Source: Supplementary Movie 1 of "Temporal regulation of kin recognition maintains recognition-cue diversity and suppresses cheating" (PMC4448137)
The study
On starvation, the amoebae aggregate and develop into multicellular fruiting bodies made of spores and stalk. Two variable membrane proteins, TgrB1 and TgrC1, let cells tell kin from non-kin. The authors mix strains with matching or non-matching versions and test what this does to development, spore production and cheating.

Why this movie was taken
To follow a rare strain among a non-matching majority. Cells carrying the AX4 tgrB1-C1 alleles and GFP (green) were mixed 1:1,000 with cells carrying the QS31 alleles and RFP (red). Both have the same AX4 genetic background and differ at the tgrB1-C1 locus. Single panel, fluorescent confocal microscopy at a fixed position on agar, one picture every 10 min from 7 to 23 h of development; pictures from different vertical positions were used for best resolution. The grey image is probably transmitted light (not stated). No clock or scale bar is visible in the frames supplied.

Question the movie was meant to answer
Where are the rare green cells relative to the red majority and its multicellular structures during development, and does this change over time?

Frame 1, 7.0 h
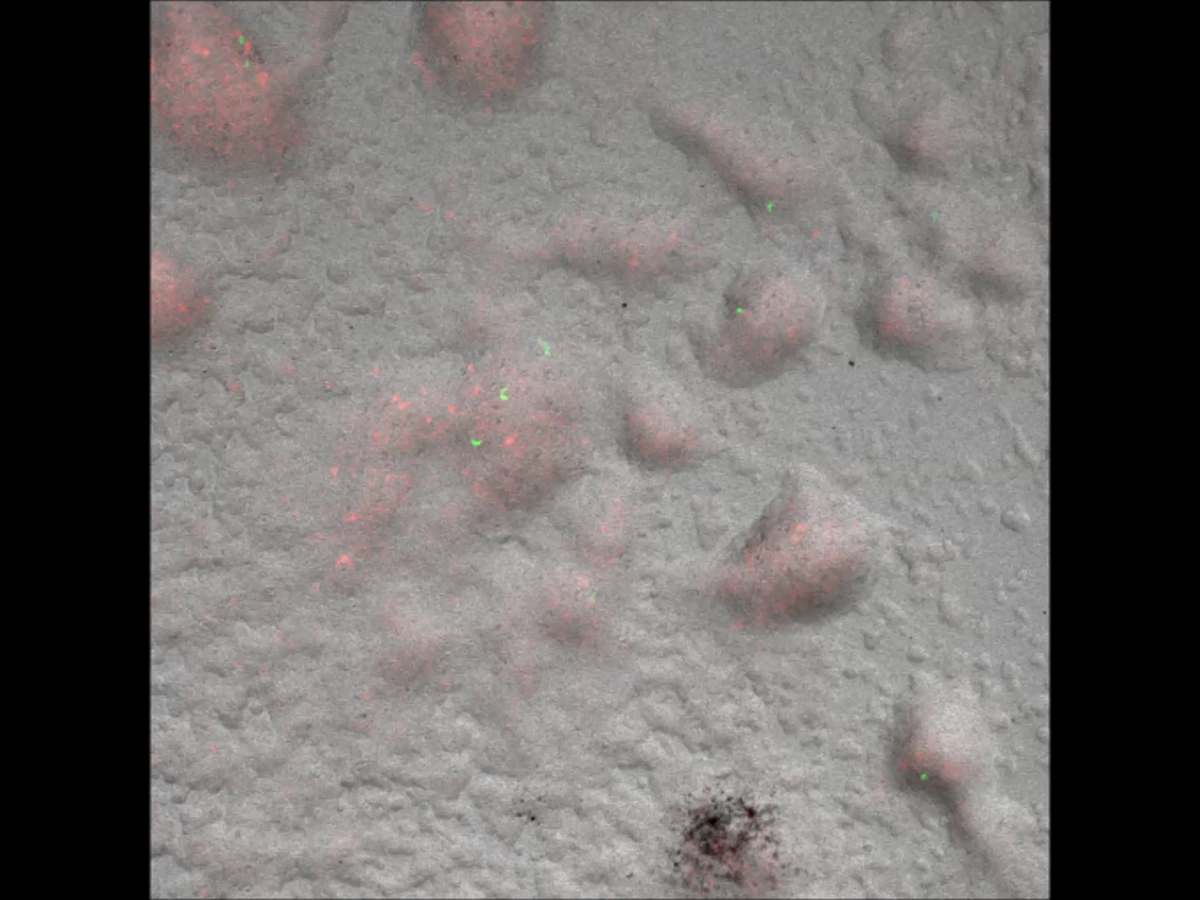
Starved Dictyostelium amoebae are gathering from a lawn of single cells into multicellular groups. From other work, they relay pulses of cAMP, crawl up the gradient and join head to tail in streams that feed mounds. A mound then normally becomes a tight, tipped aggregate, and prespore and prestalk cells sort out to build a fruiting body. TgrB1 and TgrC1 appear on the surface during aggregation and bind each other between neighbouring cells, serving as receptor and ligand. A matching pair supports adhesion and signalling that lets development proceed. Here rare GFP cells with AX4 alleles are surrounded by RFP cells with QS31 alleles, so almost every contact they make should be mismatched, while the shared genetic background leaves the tgr locus as the main difference.

At 7 h the population is in late aggregation. RFP cells form loose, irregular mounds, some still trailing streams, and the central group is diffuse; no tips are evident. About ten GFP cells are visible, mostly singly, within the outlines of these aggregates or at their margins. The minority has therefore apparently co-aggregated, as expected if both strains follow the same cAMP signals, and shows no clear segregation yet. A projected view cannot tell whether a cell lies inside a mound or on its surface.

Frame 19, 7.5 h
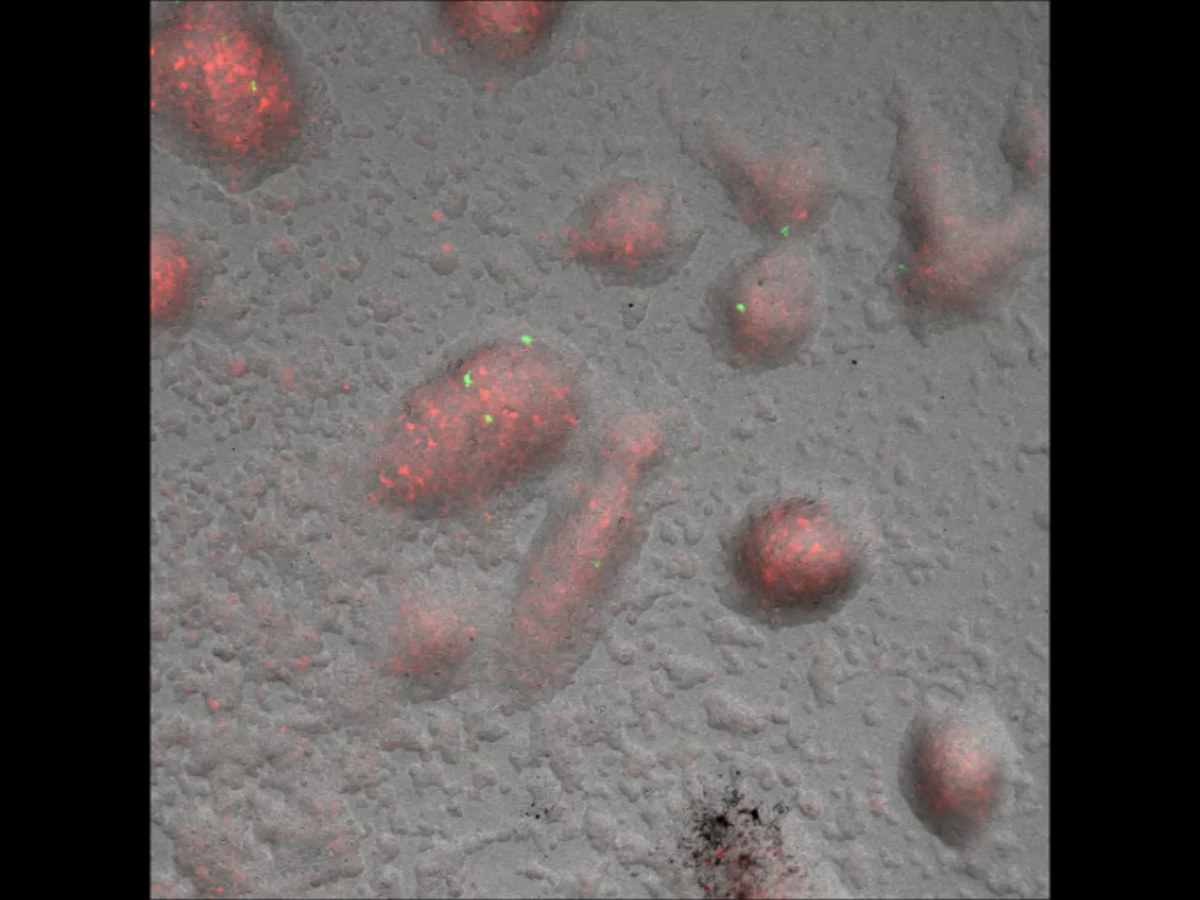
The RFP majority is turning loose aggregates into compact mounds, the step at which sustained cell-cell adhesion matters most. RFP cells carry matching QS31 proteins, so TgrB1-TgrC1 binding among them probably helps hold these mounds together, alongside other adhesion molecules and continuing cAMP chemotaxis. In the diffuse central group, two lobes close up and fuse into one smooth-edged oval. Beside it, scattered patches merge into an elongated aggregate that joins a small neighbour, and other mounds draw in their streams and round up. Stronger RFP signal fits denser packing, though a changed focal plane could add to it.

The GFP cells are carried along: three stay with the central mound, one of them at its edge, and one rides in the elongated aggregate. Several others sit at margins, but some did so at 7 h, so this is not yet exclusion. The GFP cell in the mound that had a long trailing stream fades from view, probably by moving out of focus. Co-aggregation therefore still holds despite mismatched contacts.

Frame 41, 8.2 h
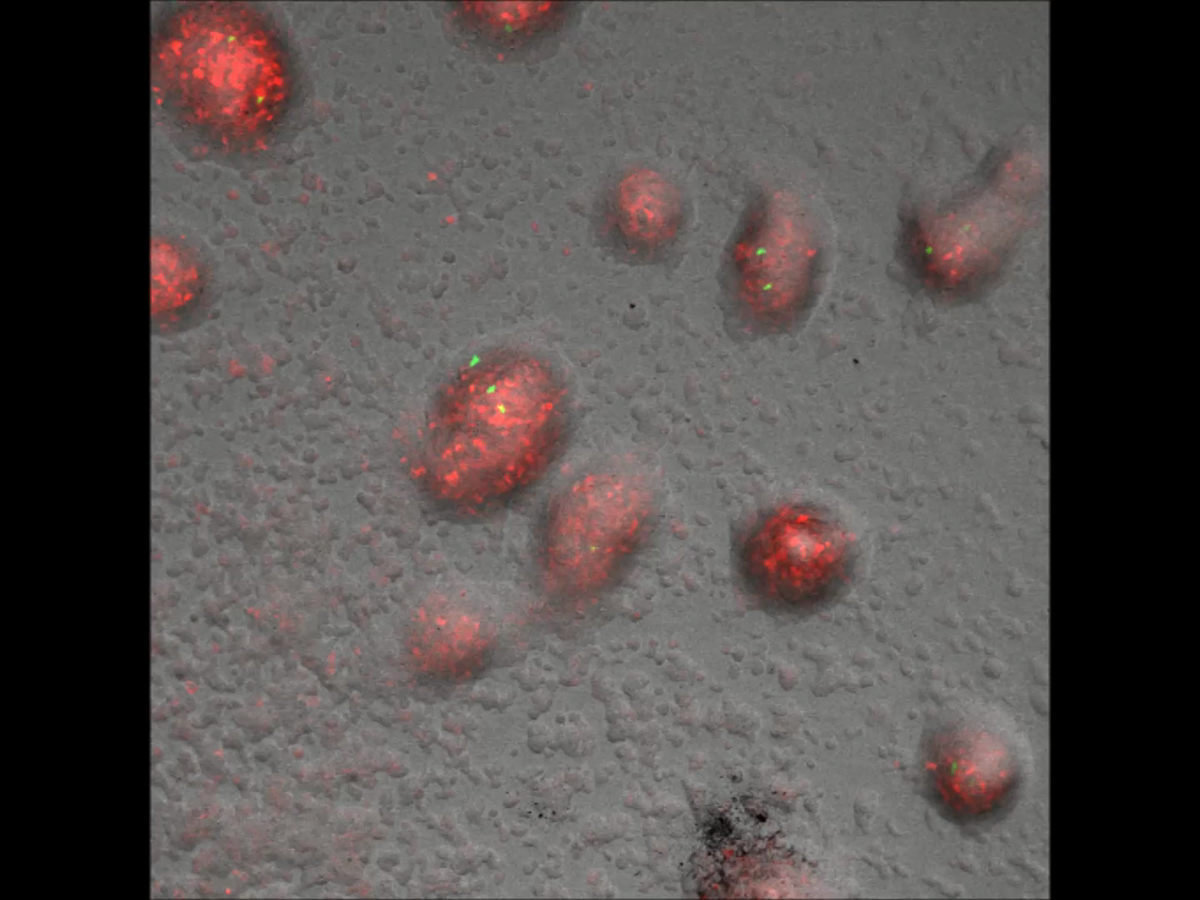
The aggregates are still gathering and tightening, and GFP cells are being taken up with the RFP majority. Two neighbouring aggregates, one with a trailing stream, make contact, form a waisted bridge and become one oval mound. The GFP cell that sat between them and the one near the margin of the lower aggregate now both lie within its outline. A marginal GFP cell in the forked aggregate also comes to lie inside as that aggregate's arm draws in. This argues against early exclusion and fits a shared cAMP response that overrides mismatched contacts, though depth is unresolved.

In the central mound, the rim GFP cell stretches and moves along the edge while two inner cells shift the other way, so GFP cells are motile or carried by local flow rather than fixed in place. The three end closer together; matching TgrB1-TgrC1 adhesion could contribute, but compaction and chance suffice. The elongated aggregate shortens into an oval, and no tips are evident.

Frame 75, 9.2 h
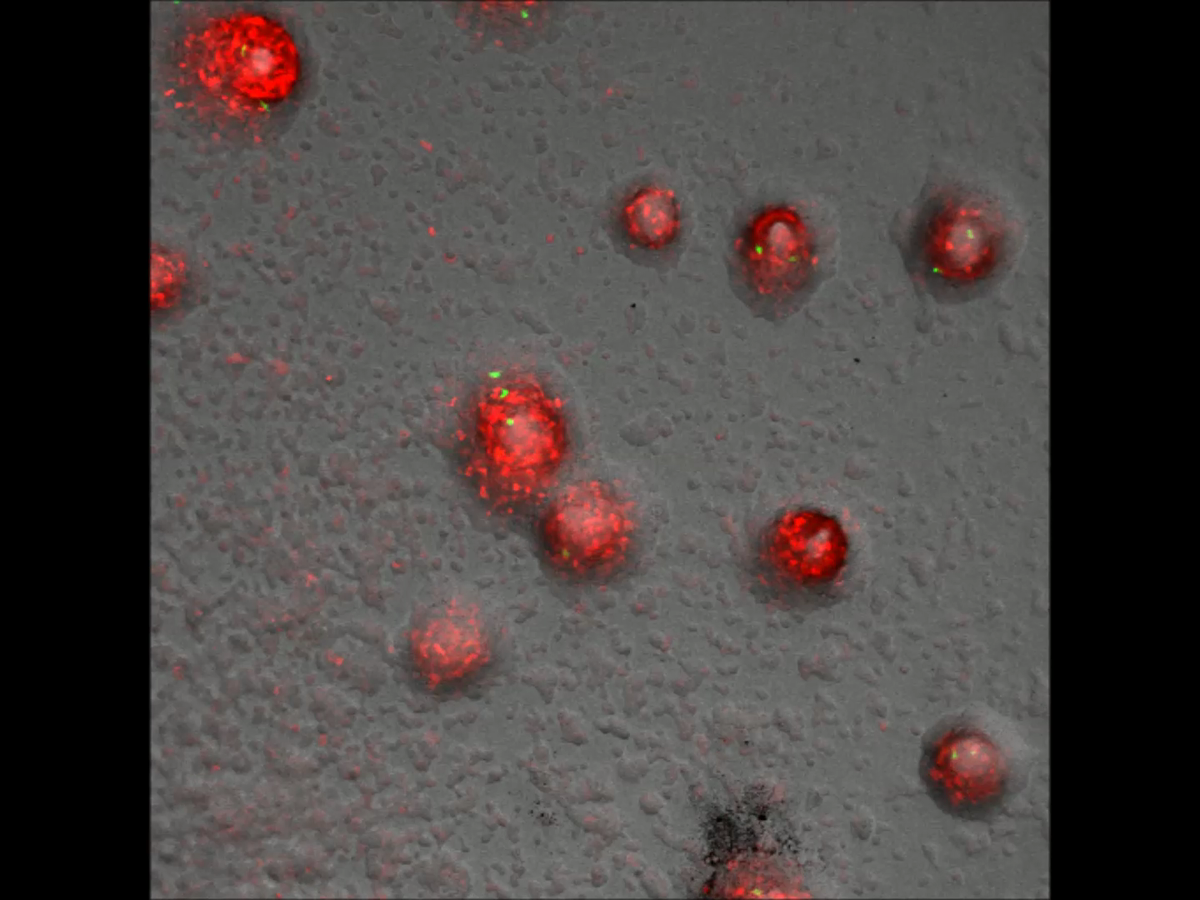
The mounds are moving from gathering cells to tightening into compact, probably taller aggregates. RFP cells pack into dense cores with looser cells around them, and several cores now show a bright rim around a pale middle. That suggests a dome rising through the focal plane, perhaps before tip formation, although optical sectioning alone could give this ring. The forked aggregate draws in its arm. A bridge that had formed between the free end of the elongated aggregate and the small mound beyond it parts by about 8.5 h, so that contact did not become a fusion. The elongated aggregate rounds up against the central mound instead.

GFP cells remain associated with the mounds, but several drift outward. In the central mound the three keep a line from rim toward core: one stays at the edge, the middle one comes nearer the edge, and the third remains deep. In the forked aggregate, a GFP cell that had come inside slips back to the margin by about 8.5 h and stays there, while another sits near the core. In the large corner mound, a GFP cell that lay inside reaches the rim. Mismatched cells may be starting to lag as the cores tighten, but many RFP cells also remain peripheral, so selective exclusion is not established.

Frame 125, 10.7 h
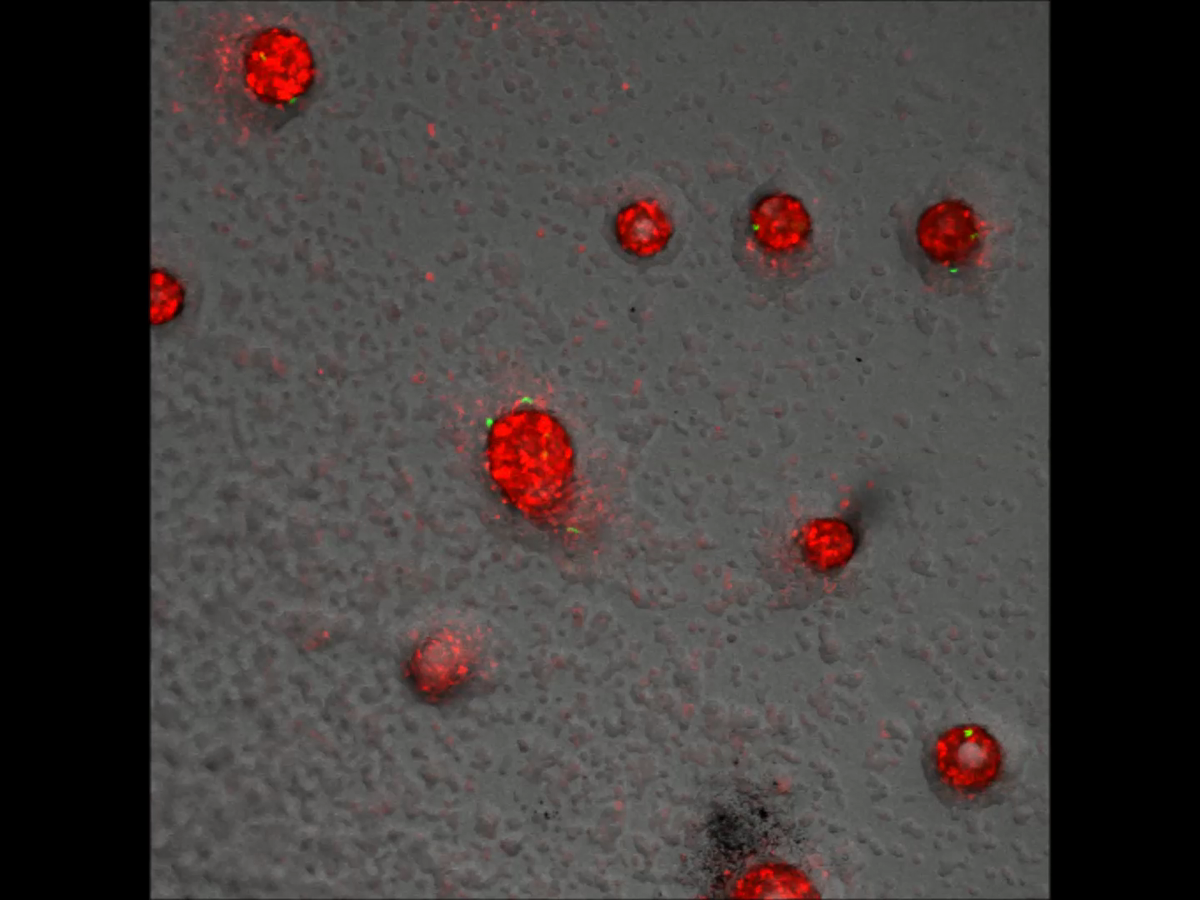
The RFP cells complete tight aggregate formation, and the GFP minority begins to separate from them. Most mounds shrink into dense cores with sharp edges, leaving a sparse halo of loose cells. The central mound and its elongated neighbour form a waist by about 9.7 h and are one smooth oval by 10.7 h, as matching QS31 cells can cohere. The mound beside them pushes out a dark projection, probably a tip rising out of focus.

At the fused oval, the rim GFP cell stays at the edge while two others end outside: one leaves the outer zone of the central mound by about 10.1 h, and the one from the elongated aggregate is left among loose cells at the other end. A fourth moves through the core, then fades. In the far-right mound, a GFP cell once near the middle reaches the margin, where another already sat. By 10.7 h about half of the eight GFP cells detected lie outside dense cores, against roughly one sixth of the RFP signal. That favours selective segregation over general lag, although GFP cells buried in cores may be missed. In equal mixes, these two allele types also segregate by about 10 h (PMC4404348). Mismatched Tgr proteins probably fail to support cohesion or the signalling for it, but the movie measures neither. A few GFP cells still overlap cores.

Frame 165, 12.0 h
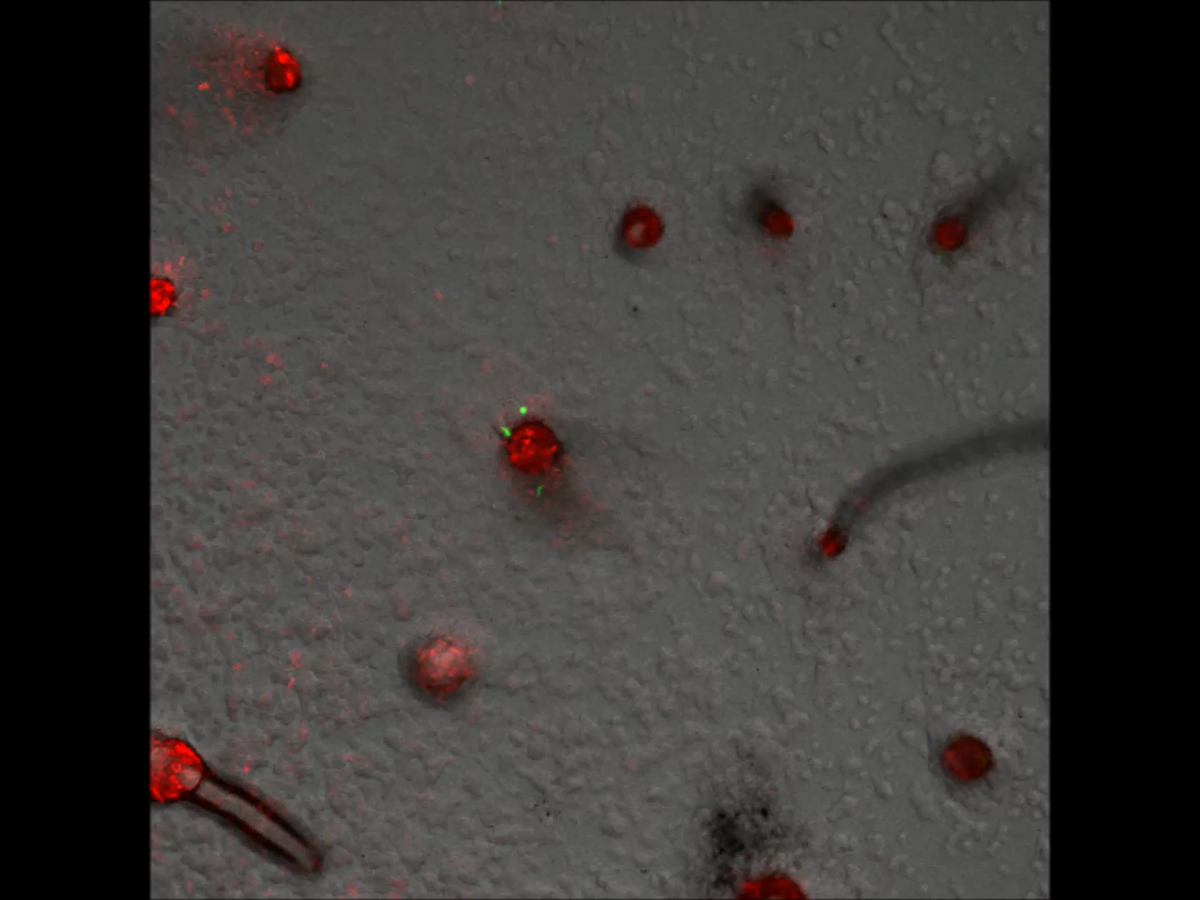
The tight aggregates are now becoming fingers, as cells leave the base and move up into a tip-led column. The mound beside the central oval shows this best: its RFP base shrinks while the dark projection, now confirmed as a tip, lengthens into a long, out-of-focus finger. Two mounds in the upper row send up shorter projections, and another finger enters at the lower left. A focal shift at 12.0 h exaggerates the final shrinkage and dimming.

At the central mound, two GFP cells stay just outside the edge and a third follows its retreating base, so all three remain at substrate level while RFP cells probably move upward. The far-right mound also keeps a GFP cell outside its margin. Elsewhere peripheral GFP cells go back in. In the large corner mound, the cell at the rim since about 9 h enters the outline by about 11.1 h and lies among two other GFP cells. In the middle upper mound, another crosses from the margin into the outline. A GFP cell in the lower-right mound stays within it and shifts round, perhaps carried by rotational flow. Exclusion of mismatched cells therefore looks partial and reversible, although a projected view cannot separate entering a mound from crawling over it. The cells in the upper and lower-right mounds are missing at 12.0 h, which may be the focus change.

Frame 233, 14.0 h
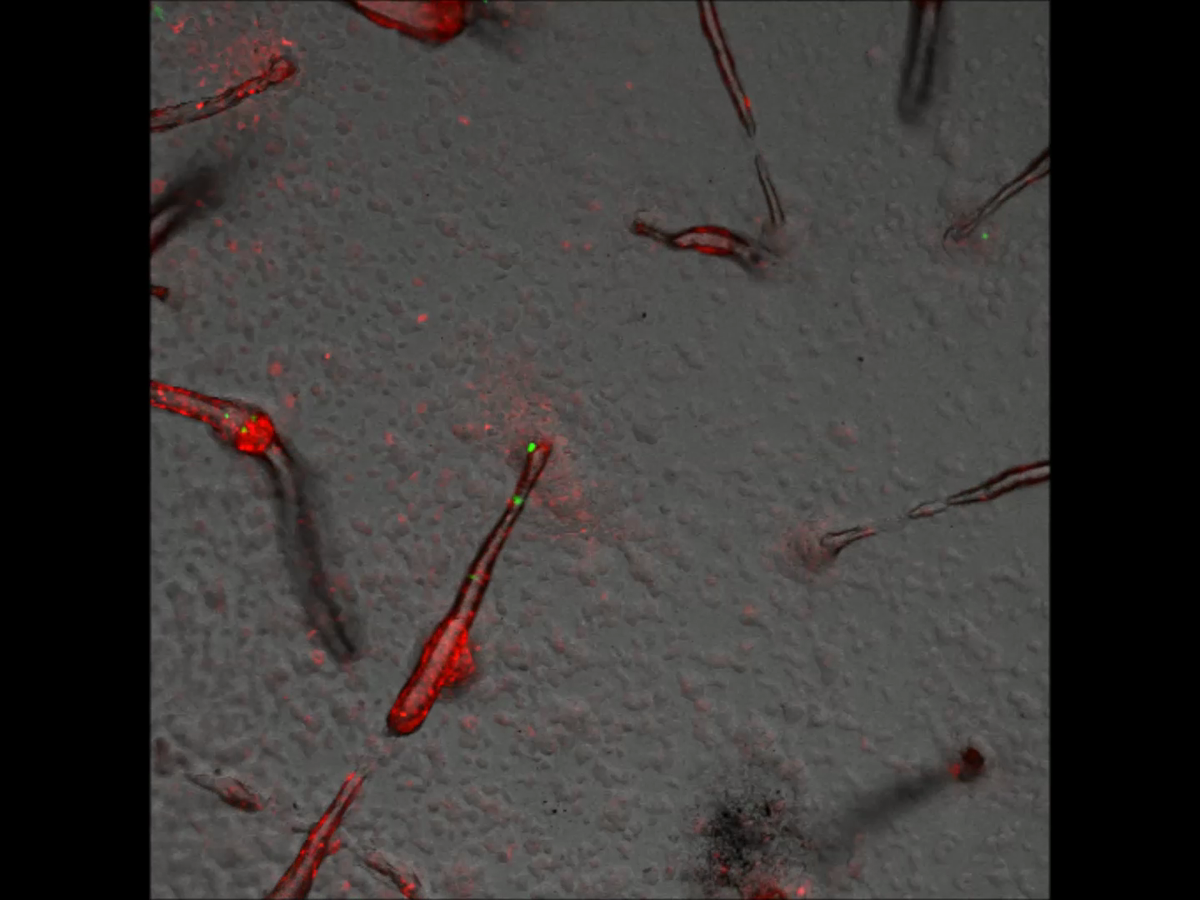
The tight aggregates have become migrating slugs, and the GFP cells excluded at the central aggregate rejoin its base and column. Its finger leans one way, then the other, until about 13.3 h. By 13.7 h it lies on the agar as a long column stretched across the neighbouring mound. By 14.0 h that column has parted: its front moves on out of view, while the tail joins a blunt body at the mound, which has probably fused with the rear cells. Elsewhere slugs leave thin, nearly empty trails, probably collapsed slime sheath with shed cells.

From about 12.1 to 12.7 h, two of the three excluded GFP cells move into the outline of the shrinking base while the third stays on its rim. By 14.0 h two bright GFP cells sit in the narrow tail with a fainter one ahead. Lagging at the rear fits weak mismatched cohesion. At 13.7 to 13.8 h, however, other GFP signals travel in the column's front, which departs with them; one may be the cell that faded in the core earlier. So mismatched cells are not confined to the rear. A slug entering from the left also carries GFP cells within its outline. Others are left behind, including one beside an upper-right trail, so both rejoining and shedding occur.

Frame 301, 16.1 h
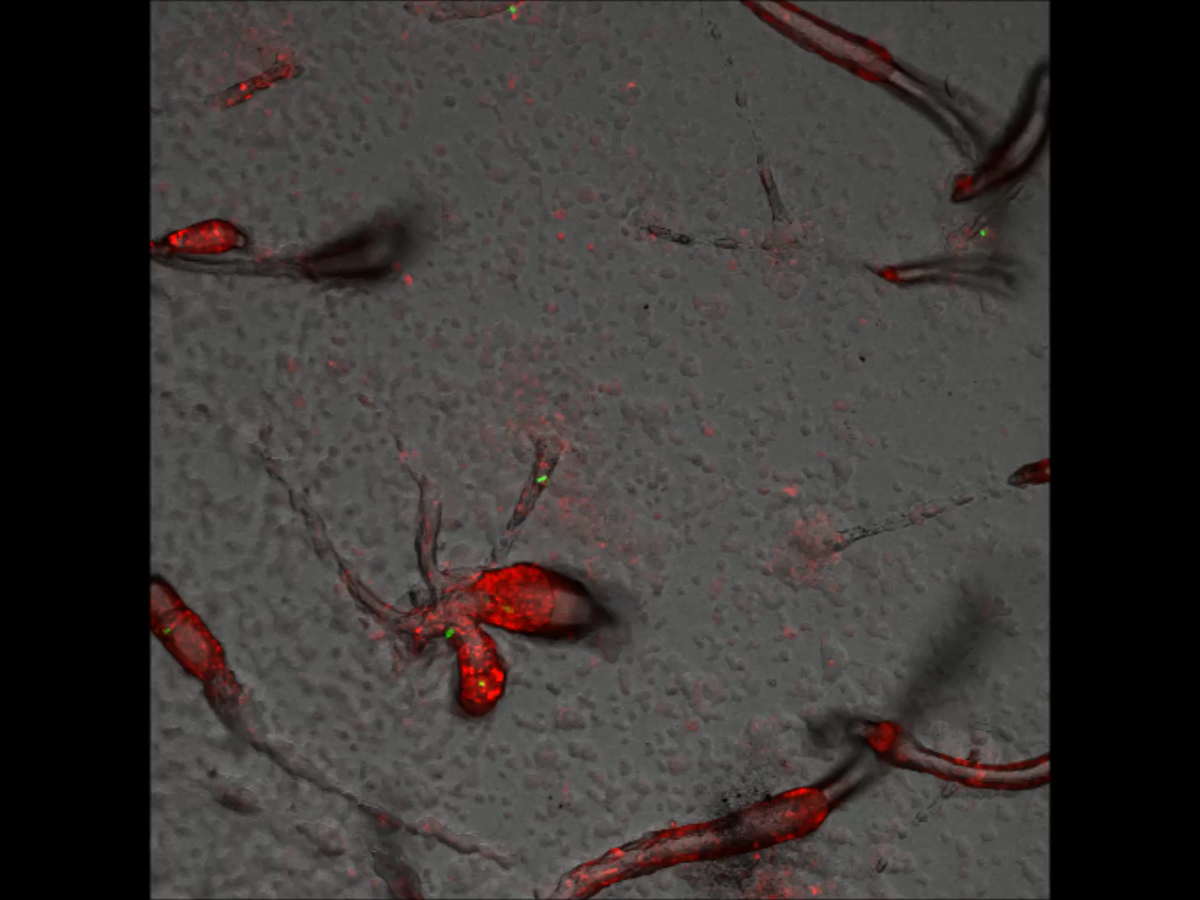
Slugs are now colliding, merging and re-emerging, and GFP cells are both carried along and shed. The slug from the left touches the central body by about 14.4 h, and a third arrives from the same side by 15.4 h. Fingers rise from the junction by 15.7 h, and by 16.1 h two compact bodies leave behind three thin, nearly empty trails. RFP cells share QS31 proteins, so matching contacts probably let separate slugs cohere. The larger body's front is raised out of focus, so its weak RFP does not by itself mark a prestalk tip.

Of the two bright GFP cells in the central tail, one stays stranded in the collapsing sheath. The other travels to the junction but ends behind the departing bodies. The fainter cell ahead of them enters the merged mass by about 15 h, and GFP cells in the left slug's long tail also move forward into it. GFP signals then lie within both new bodies at about 16 h. A lower slug carries one too, while the GFP cell beside the upper-right trail stays put as a slug passes. Some mismatched cells therefore lag and are lost, consistent with weak cohesion, but others keep pace and are integrated into slugs.

